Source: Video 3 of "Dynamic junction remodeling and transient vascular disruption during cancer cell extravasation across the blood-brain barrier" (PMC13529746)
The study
The authors made a knock-in zebrafish line, Ki(cdh5-eGFP), in which eGFP is fused to endogenous VE-cadherin, an endothelial adherens junction protein. They inject human cancer cells into the circulation of living larvae and film them in the brain vessels.

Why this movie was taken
It is the wide-field view of the assay with MDA-MB-231 triple-negative breast cancer cells. About 200 TagBFP-labelled cells (magenta) were co-injected with Alexa 568-dextran (red, a tracer put into the blood) into the common cardinal vein of a 3 dpf larva. Green is VE-cadherin-eGFP at endothelial junctions; the paper notes that green signal on the skin is autofluorescence. Single panel, confocal z-stacks with 1 µm steps, larva embedded in agarose. One frame every 5 min; the printed clock (hh:mm) runs from 00:00 to 05:35; its zero relative to injection is not stated. Scale bar 50 µm. The white arrow marks the site the authors followed.

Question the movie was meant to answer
What do the cancer cells do in the brain vessels over time, and do the junction label and the dextran change near them, especially at the arrow?

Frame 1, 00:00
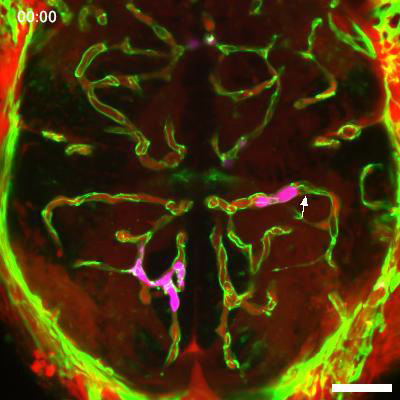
The brain capillaries of this 3 dpf larva are tubes of thin endothelial cells sealed edge to edge by VE-cadherin, whose extracellular domains bind the same protein on the neighbouring cell and whose tails link to actin through catenins. The eGFP fusion therefore outlines cell borders, seen as paired lines along most vessels. At this age the blood-brain barrier is still immature: in other 3 dpf larvae, 10 kDa dextran and an 80 kDa plasma protein entered midbrain tissue (PMC6726461). Dextran fills many lumens here, over a haze in the tissue that serves as the baseline for any leak.

The experiment asks what tumour cells lodged in these vessels do, and whether the junctions or barrier give way around them. The cancer cells are already lodged. On one side of the midline, they have been moulded into a branched mass matching a vessel fork; on the other, two bodies lie in line within a transverse capillary, the larger just short of the arrow. These shapes suggest trapping by size, though adhesion may contribute. Just past the larger body, the vessel is narrow and its dextran weak, perhaps because the cell obstructs flow, but its junction label persists. The cells appear intravascular, with no clear exit or local dextran leak yet.

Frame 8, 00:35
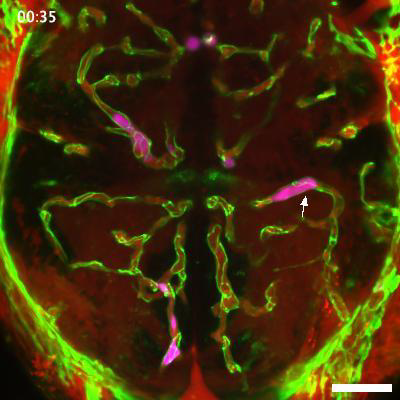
Being lodged proves temporary: the tumour cells are squeezing along the capillaries rather than leaving them, so the branched mass was less firmly trapped than I first suggested. Its side branches empty within about 15 minutes, partly because separate pieces move out through them: at 00:10 one sits at the end of a lateral branch, and by 00:15 it has largely gone. The leading body travels roughly 45 µm down the outgoing vessel, trailing a thin strand that thins and breaks up, leaving a small piece at the fork. The vacated branches keep their VE-cadherin outlines and contain dextran, so passage left no visible breach. Another cell group enters the anterior loop on the same side and moves along it.

At the arrow, the two bodies become one continuous elongated mass whose front advances about 15 µm, mostly in the first 20 minutes, then nearly stalls. Blood pressure pushing deformable cells, active crawling, or both could explain this creep. Junction label still borders the mass, with no local dextran leak. Nearer the midline, this vessel loses both labels, probably by shifting out of the imaged depth rather than losing junctions.

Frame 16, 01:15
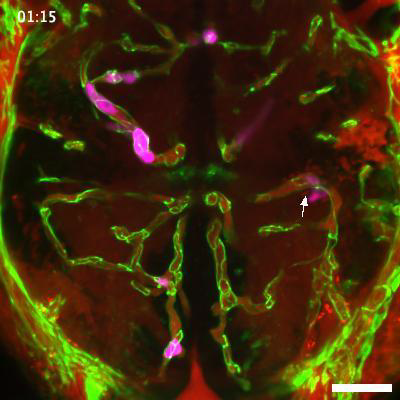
The stalled tumour mass at the arrow gives way abruptly, and the vessel leaks in the same five minutes, so it probably breaks through the wall here. After nearly holding its place for half an hour, its rear draws forward by 01:10. At 01:15 about two thirds of its TagBFP signal is gone and dextran refills the lumen it had plugged and the descending segment beyond. A body remains beside the vessel, on the inner side of the bend, with a fainter one at the bend itself. The first is displaced sideways from the vessel, as expected of an escaping cell or fragment; the missing part may have been swept away, lost from depth or torn up.

Dextran specks appear around the outer side of the bend, and a ragged cloud floods tissue roughly 35-75 µm lateral to it, flattening nearby round vessel profiles. VE-cadherin at the bend drops sharply while vessels farther away keep theirs. This fits a sudden local breach, although the opening itself is unresolved, a depth shift could lower the label, and a separate lateral source is possible.

Elsewhere, tumour cells keep travelling through vessels: one cluster swells into the loop beside the midline, then passes into an oblique branch, with no comparable leak.

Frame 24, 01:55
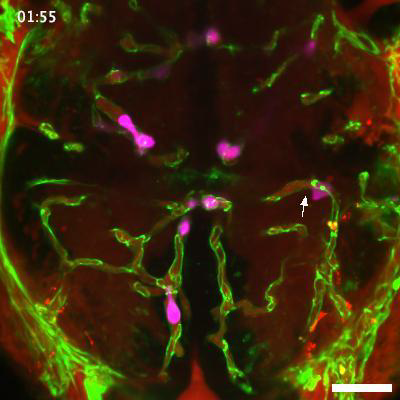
The wall at the arrow is probably closing behind an escaping tumour cell. By 01:20 VE-cadherin at the bend is brighter than before the breach, drawn into a compact loop that condenses into bright spots by 01:45-01:55. A rounded dextran pocket sits against this loop on the outer side and fades over about 20-30 minutes, perhaps a local leak or bleb being sealed off. One TagBFP body stays on the inner side of the bend, a few micrometres off the vessel, while the lumen beside it carries dextran; this favours escape over simple passage downstream. The larger lateral cloud loses about two thirds of its excess by 01:25 and leaves scattered spots, so leakage was brief and the tracer then dilutes or is taken up by cells.

In the loop beside the midline, the upper tumour cells clear by 01:30, but the remaining body sits within a VE-cadherin outline until 01:40. It then becomes branched and finally dumbbell-shaped, perhaps squeezing through the wall or into a branch. On the same side, the paramedian cell reverses: it moves back about 30 µm toward the fork it had left, where a strand extends from the remnant. Active pulling or reversed flow could explain this. New cells reach the midline vessels.

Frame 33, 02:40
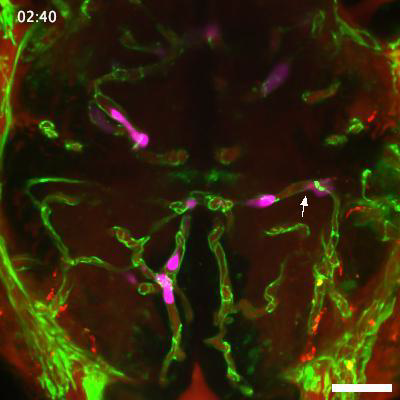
Tumour cells now coincide with two new leaks, across the midline from the arrow. A TagBFP body at the lateral corner of the anterior loop at 02:05 is gone by 02:10, when a dextran streak runs from that corner into the tissue. Another cell fills a small, separate lateral vessel at 02:10-02:15; at 02:20 it is gone and a dextran cloud about 40 µm long lies beside the vessel. Both fade mostly within 10 minutes. The pattern suggests brief wall failure as a plugging cell moves, though no exit is visible and chance bursts are possible.

A second tumour cell follows the route to the arrow. It leaves a VE-cadherin-ringed midline vessel by 02:20, elongates and has travelled roughly 40 µm into the transverse capillary by 02:40, through the stretch that had lost both labels, so that segment is still an open tube. At the bend, the first body spreads from the inner side across the vessel to the outer side while dextran fills the adjoining lumen, with no new cloud there. It may be crawling around the wall, or the vessel may be tilting.

In the loop, a long TagBFP extension reappears within the VE-cadherin outline by 02:40, which favours probing along the lumen. Two paramedian cells converge on a branch point.

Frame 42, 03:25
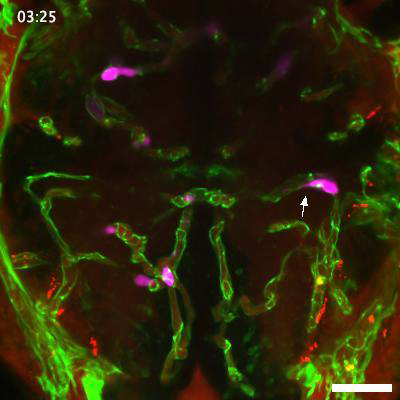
The second tumour cell now occupies the bend where the first one stopped. It advances into the wide stretch before the arrow by 02:50, rounds up and nearly stalls until 03:00, then elongates around the bend by 03:10 and stays there. This repeated arrest suggests that the bend is a physical or adhesive trap. VE-cadherin still marks the bend, and no new dextran cloud appears, but the lumen behind loses dextran and looks narrower by 03:25, probably from plugging. The first body can no longer be told apart from the newcomer, so its escape remains unproven.

In the loop, the extended cell sweeps away along the lumen by 02:55, leaving a small TagBFP remnant. This further favours intravascular movement over wall-crossing. Another cell appears farther along by 03:25; its origin is unclear.

At the paramedian junction, the lower cell turns into the lateral branch by 02:50 and has largely left view by 03:25, while the upper cell later advances into the fork. The vacated vessels keep continuous junction outlines, so passage alone does not visibly open them.

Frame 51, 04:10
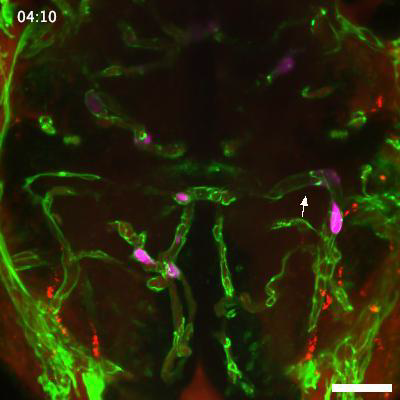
The second tumour cell passes the bend inside the vessel, so this trap is temporary. From 03:25 its front creeps around the corner while its rear stays anchored; between 04:00 and 04:10 the rear releases and the cell shortens into a compact oval about 15-20 µm farther down the descending vessel. Slow deformation followed by sudden release fits a tight corner or adhesion being overcome, by pressure, crawling or both. A faint TagBFP body stays at the outer bend. It may be the first cell, still retained, or a fragment shed by the second. The bright VE-cadherin fold at the bend dims by roughly a quarter to a third as the cell squeezes past, more than in vessels elsewhere, and opens into a looser outline. The cell may be stretching this junction, but the outline persists and no new dextran cloud appears, so nothing shows it opening.

In the loop, the bright cell thins, breaks into small bodies by 03:50 and clears by 04:10, revealing an intact junction outline. At the paramedian fork, one cell apparently jumps into the upper lateral branch by 04:00; by 04:10 the lower branch is empty and a cell occupies the fork. That could be reversal of the lower cell or a new arrival.

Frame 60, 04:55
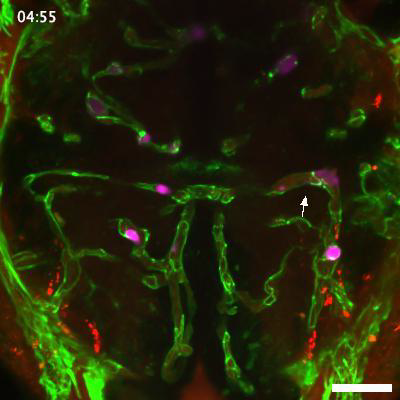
The separation at the bend strengthens the case that the first tumour cell, or a large piece of it, stayed behind. The second cell travels another 25-30 µm down the descending vessel, mostly by 04:25, then slows at the branching network and rounds up, while a faint, broad TagBFP body remains at the outer bend. Dextran refills the segment before the arrow, so plugging probably explains its earlier loss. Refilling beside the retained body fits a position outside the lumen, although wall-crossing itself is still not visible. VE-cadherin borders the vacated vessel. Bright tracer specks collect near it without a new leak cloud, perhaps trapped or taken up by cells.

At the paramedian fork, the tumour cell leaves between 04:20 and 04:25 as the upper lateral branch briefly holds two bodies. One remains by 04:30, so the other probably moved on. The fork keeps its junction outlines. Across the midline from the arrow, another cell edges about 17 µm laterally along the transverse capillary.

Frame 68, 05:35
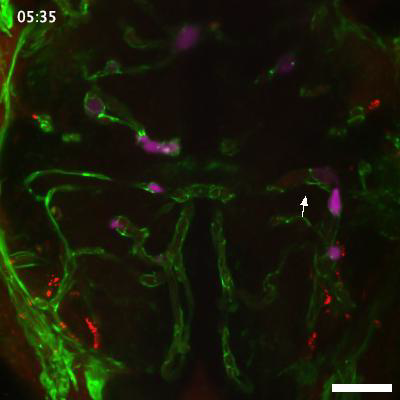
The bend at the arrow is passable within minutes, so it delays some tumour cells without being a fixed trap. A cell in the midline vessel at 05:15 is probably the tadpole-shaped one just beyond the bend at 05:20, about 100 µm on. By 05:25 it lies against the second cell at the branching network, and by 05:30 it is gone, when another midline cell appears; by 05:35 an elongated cell occupies the same descending segment. Such speed fits transport by blood flow better than crawling. The second cell stays rounded at the network, while the faint body remains at the outer bend. Cells passing beside that body support its position outside the lumen, but the crossing itself remains unseen.

No new dextran cloud appears. VE-cadherin fades at 05:35 in empty vessels too, so this is probably signal or focus loss rather than junction opening.

Elsewhere, separate bodies in the loop become a continuous mass by 05:30, through elongation or arrival. Another cell shifts about 8 µm toward the far end of its side vessel between 05:10 and 05:15, then creeps on and shrinks, perhaps fragmenting or partly leaving focus.

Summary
Brain capillaries of this 3 dpf larva are endothelial tubes sealed by VE-cadherin. MDA-MB-231 cells, wider than many of these lumens, lodge, deform and mostly travel on; at the arrow one probably crosses the wall.
- 00:00: tumour cells mould to a vessel fork and plug the transverse capillary at the arrow. By 00:35 the forked mass squeezes out through its branches and fragments, while the arrow mass nearly stalls.
- 01:10-01:15: the plug gives way, dextran refills the lumen and escapes around the bend and into lateral tissue, and VE-cadherin at the bend drops. One body, or a fragment, stays just beside the vessel.
- 01:20-01:55: VE-cadherin returns as a bright compact loop; a dextran pocket beside it fades and the lateral cloud shrinks.
- 02:10-02:20: two brief dextran leaks appear across the midline as tumour cells vanish from nearby vessels.
- 02:10-04:25: a second cell reaches the bend, elongates around it, releases by 04:10 and rounds up downstream. The first body, or a shed piece, seems to remain, now at the outer bend.
- 05:15-05:35: later cells pass the bend within minutes.

Vacated vessels elsewhere generally kept junction outlines. Arrest is therefore mostly reversible, probably set by lumen geometry, adhesion and blood pressure.

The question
The movie answers this largely, but not completely. It clearly shows tumour cells arresting, deforming, fragmenting and moving within vessels (00:00-00:35, 02:10-04:25). At the arrow, a body beside the vessel, a sudden leak and a junction change coincide at 01:15, and a body then persists while dextran and other cells pass (to 05:35), so extravasation is probable. The body lies on the inner side of the bend until about 02:00, then spreads to the outer side. No frame shows the crossing, and the view cannot exclude a body at another depth.

VE-cadherin at the bend falls by about a third at 01:15 while vessels farther away do not change. By 01:20-01:25 it is brighter than before the leak and drawn into a compact loop, which fits junction remodelling around a closing breach; no gap is resolved and a depth shift may contribute. It dims again as the second cell squeezes past (03:25-04:00), without a leak. Dextran near the arrow falls where cells plug the lumen, returns on release, and escapes at 01:15, leaving a pocket until about 01:50. Late fading of both labels is widespread, so it is not evidence of local opening.

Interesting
1. Leaks in bursts. Dextran bursts into tissue at three sites (01:15, 02:10, 02:20), each within five minutes of a tumour cell moving or vanishing nearby, and fades mostly within about 10-20 minutes. In companion close-ups from the same study, dextran also appears outside vessels as tumour cells bulge through. Cells may tear the wall, or release of a plug may raise pressure. However, 3 dpf vessels also show rare spontaneous bursts (PMC6726461). Confidence in the association is moderate, in the cause low. Tumour-free larvae, inert beads and fast volumetric imaging could test it.

2. Tracer uptake. Bright dextran spots collect along lateral vessels on both sides, including away from the clouds, and persist as lumens dim (01:15-05:35). Scavenger cells may be clearing it: brain lymphatic endothelial cells line the mesencephalic vein at 3 dpf and take up 10 kDa dextran at 5 dpf (PMC5457137), and parenchymal cells also fill with tracer at 3 dpf (PMC6726461). Confidence is moderate for uptake, low for identity. Mrc1a and macrophage reporters, with tumour-free controls, would test both.

3. Stable arrest and wall remodelling. A faint cell in the anterior loop stays in a VE-cadherin-ringed pocket (02:40-05:35), and junction label is bright and folded beside the retained body (01:20-03:05), reappearing as a fold by 04:15. Endothelium may be reshaping around arrested cells; in another zebrafish model, endothelial cells cover tumour cells as they leave the lumen (PMC4277486). Overlap in depth could mimic this. Confidence is low. Single-cell z-resolved imaging with a membrane or lumen marker would test it.

